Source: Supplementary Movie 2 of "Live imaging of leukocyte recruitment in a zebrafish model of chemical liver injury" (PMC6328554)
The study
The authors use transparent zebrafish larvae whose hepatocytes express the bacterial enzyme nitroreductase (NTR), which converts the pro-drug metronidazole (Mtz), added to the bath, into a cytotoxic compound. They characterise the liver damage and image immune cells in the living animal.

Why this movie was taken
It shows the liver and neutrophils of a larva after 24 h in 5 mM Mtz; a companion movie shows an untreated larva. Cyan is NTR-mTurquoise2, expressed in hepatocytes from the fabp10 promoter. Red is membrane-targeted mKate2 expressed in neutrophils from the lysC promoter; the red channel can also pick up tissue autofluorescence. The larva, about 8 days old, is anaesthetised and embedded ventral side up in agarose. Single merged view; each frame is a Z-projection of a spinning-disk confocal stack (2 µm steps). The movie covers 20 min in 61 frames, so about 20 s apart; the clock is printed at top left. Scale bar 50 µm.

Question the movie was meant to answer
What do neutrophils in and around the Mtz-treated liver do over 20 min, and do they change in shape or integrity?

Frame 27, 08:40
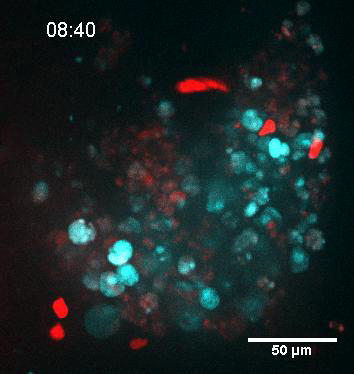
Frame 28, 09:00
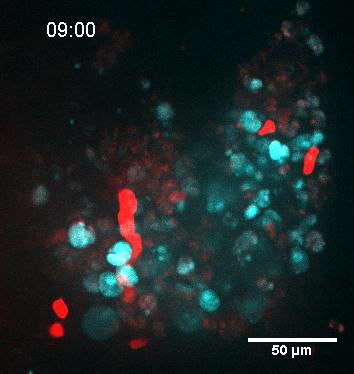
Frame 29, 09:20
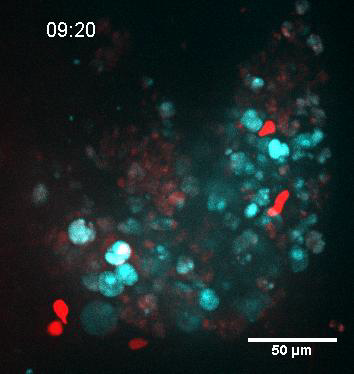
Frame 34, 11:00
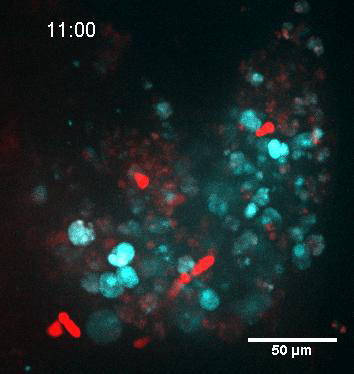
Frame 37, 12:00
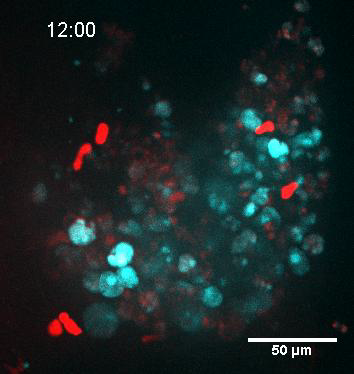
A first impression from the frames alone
Third cell runs into an arrested cell, and the two turn together before parting. Three neutrophils appear in turn at one spot (08:20, 11:00, 14:20). The first passes through, the second stops and the third meets it at 15:20. The joint mass holds a broad shape, turns nearly a right angle at 18:40-19:20, bends round remnants and shows a cleft at 20:00. A narrow vessel blocked by one cell explains the queue. The joint turning into the earlier cell's path is more surprising and could mean the follower pushes or signals to the leader.

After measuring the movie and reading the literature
Two neutrophils meet, stay touching, then separate
In one damaged fish liver, one white blood cell ran into another that had parked, and about four and a half minutes later one of them left along the route an earlier cell had taken; the movie cannot prove which one left, and it does not show that the two turned together.

What the movie cannot tell comes first. Both cells are one colour, about half of the merged pixels are saturated, and I could not follow a border between them in frames 47-59. Which cell left is therefore inferred. No vessel is labelled, and this is one meeting in one larva.

What is seen is simple. Three neutrophils reach the edge of the injured liver at nearly the same point, at 08:20, 11:00 and 14:20. The first runs through, covering about 31 µm between two frames. The second slows, shifts about 6 µm west and parks. The third reaches it at 15:20. They form one mass until, from 19:00, its east side empties and its south-west end extends over the first cell's route. A dim neck at 20:00 marks two lobes.

The first reader saw the pair turn together. The measurements do not show that. The turning axis belongs to a merged outline, which at 19:00 is nearly round and has no meaningful direction. The parked cell's ground remains 77-100% filled throughout. I think the third cell most likely slipped past it, at about 55%: the parked cell had settled mostly off the first cell's route, and the side that emptied is where the third cell sat.

Three results limit that reading. The control for occupancy used four isolated cells that left, all dropping to zero, but none was replaced by a touching neighbour, so a swap would pass unnoticed. Sizes do not decide it: the final lobes are 172 and 231 px; overtaking predicts 158 and 264, while a swap, allowing for shrinkage on parking, predicts 192 and 217, slightly closer. And the advancing lobe starts between the two cells. I give a plain swap about 30% and a push or signal about 10%; nothing measured tests cause.

The untreated movie holds one comparable meeting, also ambiguous: areas suggest that a small cell passed a resident, but a bead stays attached above it. It shows that such meetings occur without the drug, not that overtaking repeats.

The passages I read in the source paper, Figs 1 and 5 and Figs S1-S2 give counts, stills and damage scores, and no traffic. The nearest result is that consecutive neutrophils at capillary forks took different branches in 23 of 32 pairs in mice. If overtaking is right, this is a single zebrafish example of a similar rule, with a parked leader. It is ordinary cell traffic, and the surprising part is not established. Two-colour photoconversion with labelled vessels, in depth, would settle it.

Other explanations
1) Swap, about 30%: cell 2 moves on and cell 3 takes its place, without any coupling. For: lobe sizes slightly closer (172/231 observed; 192/217 predicted, against 158/264 for overtaking); queue order is kept. Against: cell 2's ground never visibly empties and cell 3 must end in the same spot.
2) Push or signal with a joint turn, about 10%: a special case in which contact causes the leader to go. For: about 4 min of contact (15:20 to 19:00) before the change. Against: no measurement shows coupling; the axis is a mask effect; cell 2 was already changing shape before contact (frames 37-45). Cause is untested.
3) Overlap at different depths without contact, about 5% as the sole account: cannot be tested in a projection; also compatible with overtaking.
4) Drift, duplicated frames, or one cell dividing: excluded (two separate cells in frames 44-46).

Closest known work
PMC7220926 (opened at passages), Wang et al. 2020: consecutive neutrophils at capillary forks take different branches in 23 of 32 two-cell squads in mouse liver and lymph node; the first raises resistance and disturbs the chemoattractant gradient, and contact was judged not to matter. Same, if overtaking is right: a follower in contact takes the unoccupied path. Differs: mouse or microchip; here zebrafish, a parked leader, no vessel label, one event. Left as new: only the organism and the parked leader, and neither is established.
Abstract openings only: PMC8962364 and PMC8754422 (stalled brain capillaries); PMC4192594 (neutrophil crawling in capillaries).

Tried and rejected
Size as identity: rejected, since cell 2 shrinks on parking and a swap fits slightly better. Internal border: thresholds 235-254 give unstable pieces before frame 60, and green plus blue shows only tissue overlap at the ends. Gaussian splitting is unstable at frames 58-59. Axis of the merged mask rejected. The Movie 1 event was first read as a repeat of overtaking; the enlarged view shows a bead still attached, so it is now ambiguous. Searches for one neutrophil overtaking another gave no direct match.

